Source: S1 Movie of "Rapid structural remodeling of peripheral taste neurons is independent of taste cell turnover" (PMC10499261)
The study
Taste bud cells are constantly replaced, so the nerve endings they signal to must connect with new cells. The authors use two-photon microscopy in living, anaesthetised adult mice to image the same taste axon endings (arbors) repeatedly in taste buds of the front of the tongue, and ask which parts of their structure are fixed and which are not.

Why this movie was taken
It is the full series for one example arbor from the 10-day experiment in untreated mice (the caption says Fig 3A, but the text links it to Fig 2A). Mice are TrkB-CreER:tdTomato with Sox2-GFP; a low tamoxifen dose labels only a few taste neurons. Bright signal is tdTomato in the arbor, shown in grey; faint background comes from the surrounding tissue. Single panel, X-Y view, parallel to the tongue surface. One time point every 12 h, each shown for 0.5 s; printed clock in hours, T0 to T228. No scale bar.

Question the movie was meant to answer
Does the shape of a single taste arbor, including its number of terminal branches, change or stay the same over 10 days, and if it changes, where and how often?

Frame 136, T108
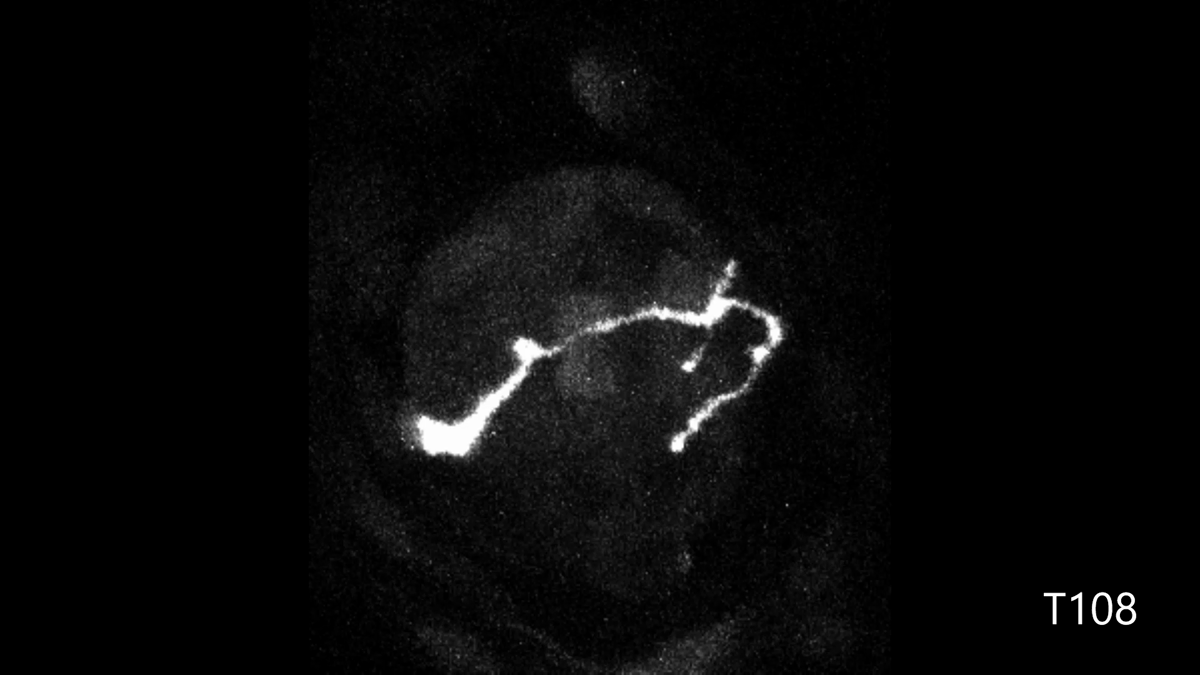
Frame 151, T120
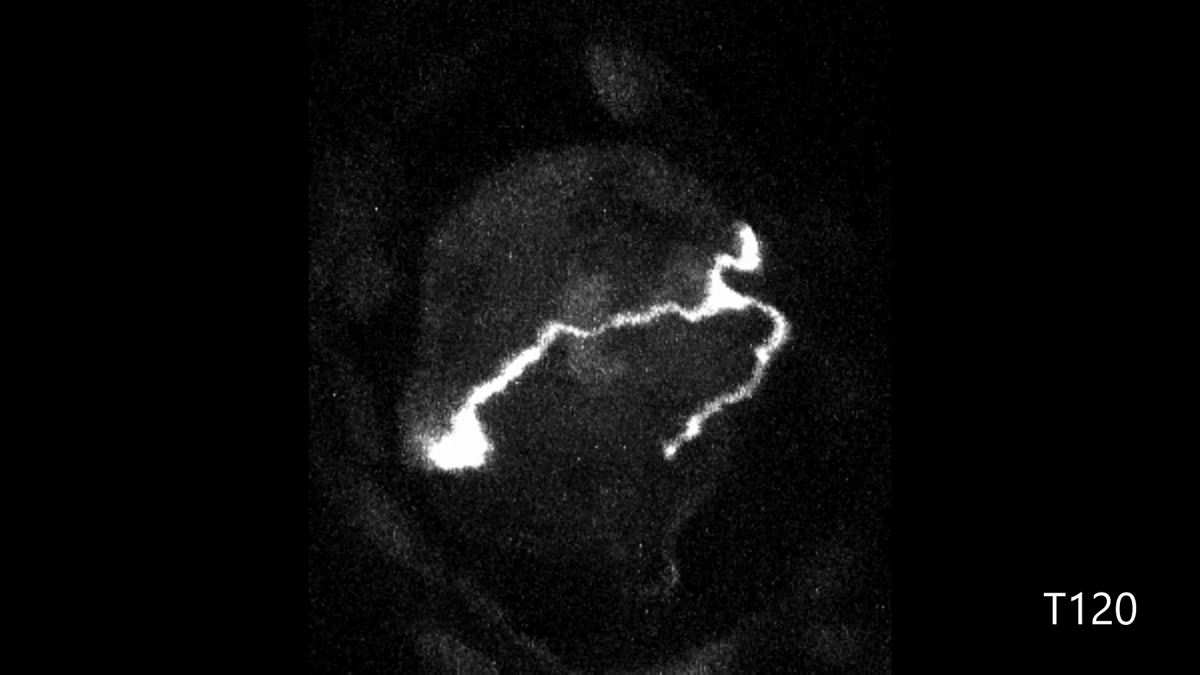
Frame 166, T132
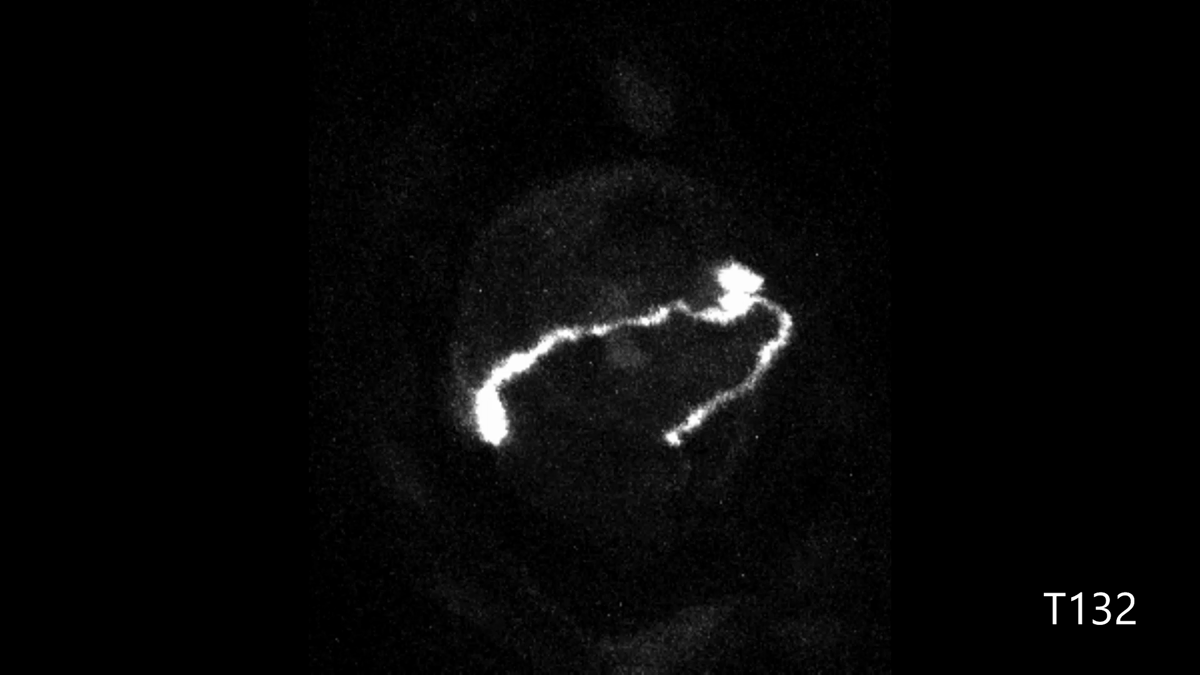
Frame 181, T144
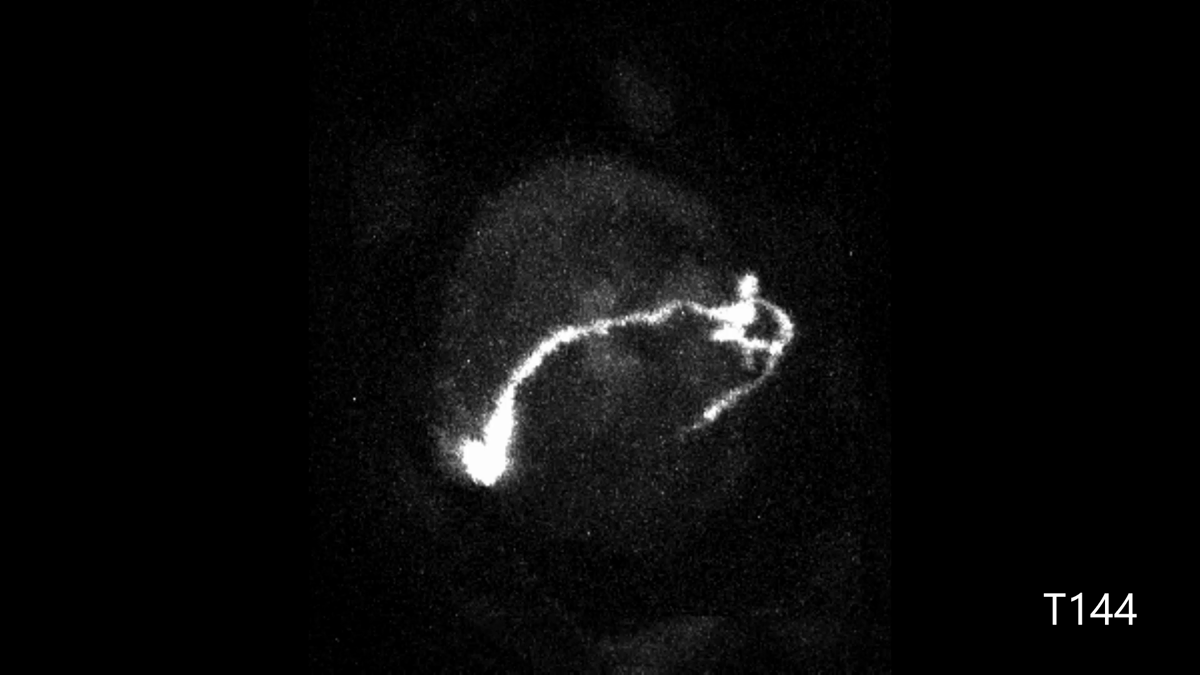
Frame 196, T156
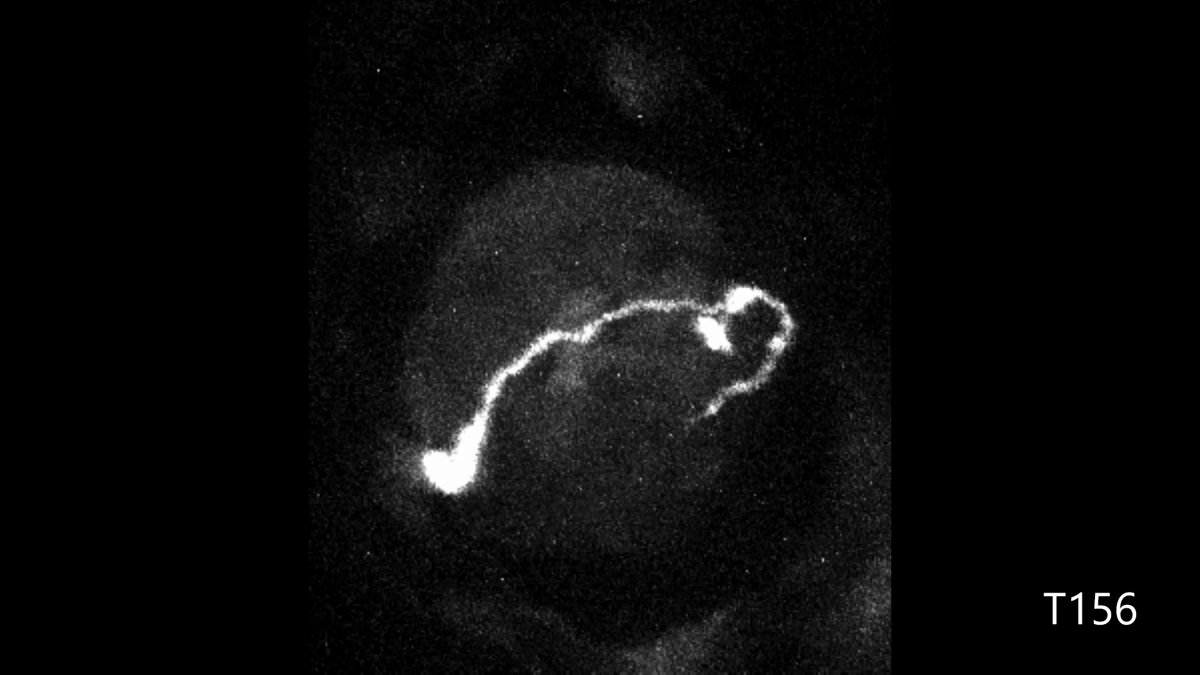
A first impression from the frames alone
A withdrawn branch may leave a persistent swelling that marks a reusable branch point. Seen: this stretch sprouts at T108, carries a thick branch at T120, a two-lobed knob at T132, a small bulb at T144, a rounded swelling at T156 and a spindle at T168 and T180. A small bump lies near here at T192 and T216, and a thick branch rises from the T216 bump by T228. Inference: the shaft may not fully reset after withdrawal but keep a local store of cytoskeleton, organelles or adhesion, so the next branch can emerge thick within 12 h. This would be a middle level of stability between fixed backbone and transient endings. Alternatives are a patch of attractive young taste cells beside this stretch, or one upright fibre repeatedly leaning in and out. At T204 no distinct bump is seen, which weakens continuity.

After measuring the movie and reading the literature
Nerve twig returns near its old site
In one taste nerve ending filmed for ten days, a side branch grew and faded and another later grew from almost the same spot, but the swelling left behind soon shrank back, and a faint bump was already there before the first branch, so nothing shows that the first branch prepared the spot.

The decisive tests, branch roots in 3D and reuse against chance across arbors, cannot be run here. What follows is one arbor, one site, one pair of branches.

A taste axon enters the bud from below, bends, and runs along the bud base, sending terminal branches up toward taste cells. The first reader saw a stretch beside the bend sprout at T108, stay swollen, and sprout again by T228, and proposed that a withdrawn branch leaves a store that makes the place reusable.

The anatomy needs correcting. Fig 2A shows this arbor from the side: the 'long branch' is the entering axon, so the site is the first crest past the entry bend. The 'two-lobed knob' at T132 is a tall upright branch seen from above, so bulb size in this film does not measure withdrawal.

I traced the shaft using the bead past the bend as zero. The reader's refutation test is passed in this projection: the T108 root spans -112 to -84 px and the T228 root -114 to -91 px; hand placement gives -94 to -110 and -94, at about 0.07 um per px. But only 1 of about 3 later outgrowths rose there, and chance alone would place one within 5-10 px in 12-33% of cases.

The persistent swelling fails. Relative to other shaft stretches the site was 1.6-1.75 times as wide before any branch, 2.3-4.2 with it, 2.3 at T168-T180, then 1.5, 1.2 and 1.4 at T192-T216. It is raised in 2 of 5 later time points. Thick outgrowth needs no swelling either: a thick left-hand branch is present at T84 where T72 shows none.

Against pure coincidence, a faint local maximum lies within 10 px of the root at 4 of 4 time points before the first sprout and 4 of 5 after withdrawal, and a nub sits there at T216. This points to a feature that pre-dates both branches, not to a scar of the first. It may equally be shaft texture or tilt: other maxima recur as well. Saturation and the flat projection limit all widths.

The paper reports fast branch turnover and swellings that precede retraction 90% of the time over 12-108 h, enough for the short-lived spindle. The passages read do not map origins. Boutons reappearing at fixed shaft positions are known in inhibitory axons; re-emergence of protrusions at one site was rare in frog retinal axons.

Conclusion: regrowth from near the same place is seen once, within error. A swelling that persists and primes it is not supported. Cause is untested.

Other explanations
1. Standing preferred site or fixed geometry that pre-dates both branches, about 30%. For: faint maximum at -97 to -106 at 4 of 4 time points before the sprout and 4 of 5 after; the same root used twice. Against: 1 site; other shaft maxima recur too (near -134 to -157 at 8 of 9 times, partly a branch at T60-T72), so lasting shaft texture is not special to this site; tilt in the projection could produce it; only 1 of about 3 later outgrowths used it. 
2. Persistent store left by the withdrawn branch that primes the next (the reader's claim), about 6%. For: spindle on the root at T168-T180; same root. Against: excess width absent in 3 of 5 later time points; no local maximum at T204; the faint feature came before the branch; 'thick within 12 h' needs no prior swelling, since a thick left-hand branch is present at T84 where T72 shows no such branch (a check picture). 
3. One upright branch that never fully withdrew, about 7%. For: upright at T132, and X-Y hides upright fibres. Against: no bump at T204. The published YZ ends at T132, so it is not excluded. 
4. Attractive young taste cells beside the site, about 3%. Cells are not resolved here; the LDE225 result, that turnover does not need new cells, is weakly against. 
5. Display or registration artefact, about 2%. Bead landmark and ratios remove drift and most gain; saturation inflates width but cannot make a branch.

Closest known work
Nearest: PMC10499261 (opened, source), same arbor; gain, loss and retraction swellings. Left as new: one pair of branches sharing a root within about 0.3-1 um, 120 h apart, and a faint shaft feature there beforehand. 
PMC3693093 (opened passages): inhibitory boutons disappear and reappear at specific shaft locations. Same: reusable places on a shaft. Differs: boutons, slice cultures, hours. 
PMC11642993 (opened passages): two-photon follow-up of taste arbors; a bifurcation at bud entry constant over 48 h while terminal branches remodelled. Differs: no regrowth at an abandoned site. 
PMC5563073 (opened passages): docked RNA precedes branch emergence in Xenopus retinal axons; re-emergence at the same site was rarely seen. Differs: minutes, developing CNS; speaks against common reuse. 
PMC9406316, PMC8440873, PMC10958033 (abstracts only): axon swellings, branch-site cytoskeleton, mitochondria and branch stability. 
Ten searches found no paper on reuse of withdrawn branch points in taste arbors.

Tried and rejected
Automatic tracing took wrong paths at several time points; replaced by a trace through the bend with hand-set tips. Absolute width alone was not used, because gain and saturation change; flux ratios are clipped too. A second reused site (T48-T72 root -124 to -138, T204-T228 roots -135 to -160) was not claimed: roots spread over 20-35 px and some lay 10-15 px off the trace, though shaft maxima also recur there. Reading the T132 knob as a contracting branch was rejected from the YZ view. The p of about 0.01 for the standing maximum is not used as proof: time points are not independent and the test was added afterwards.

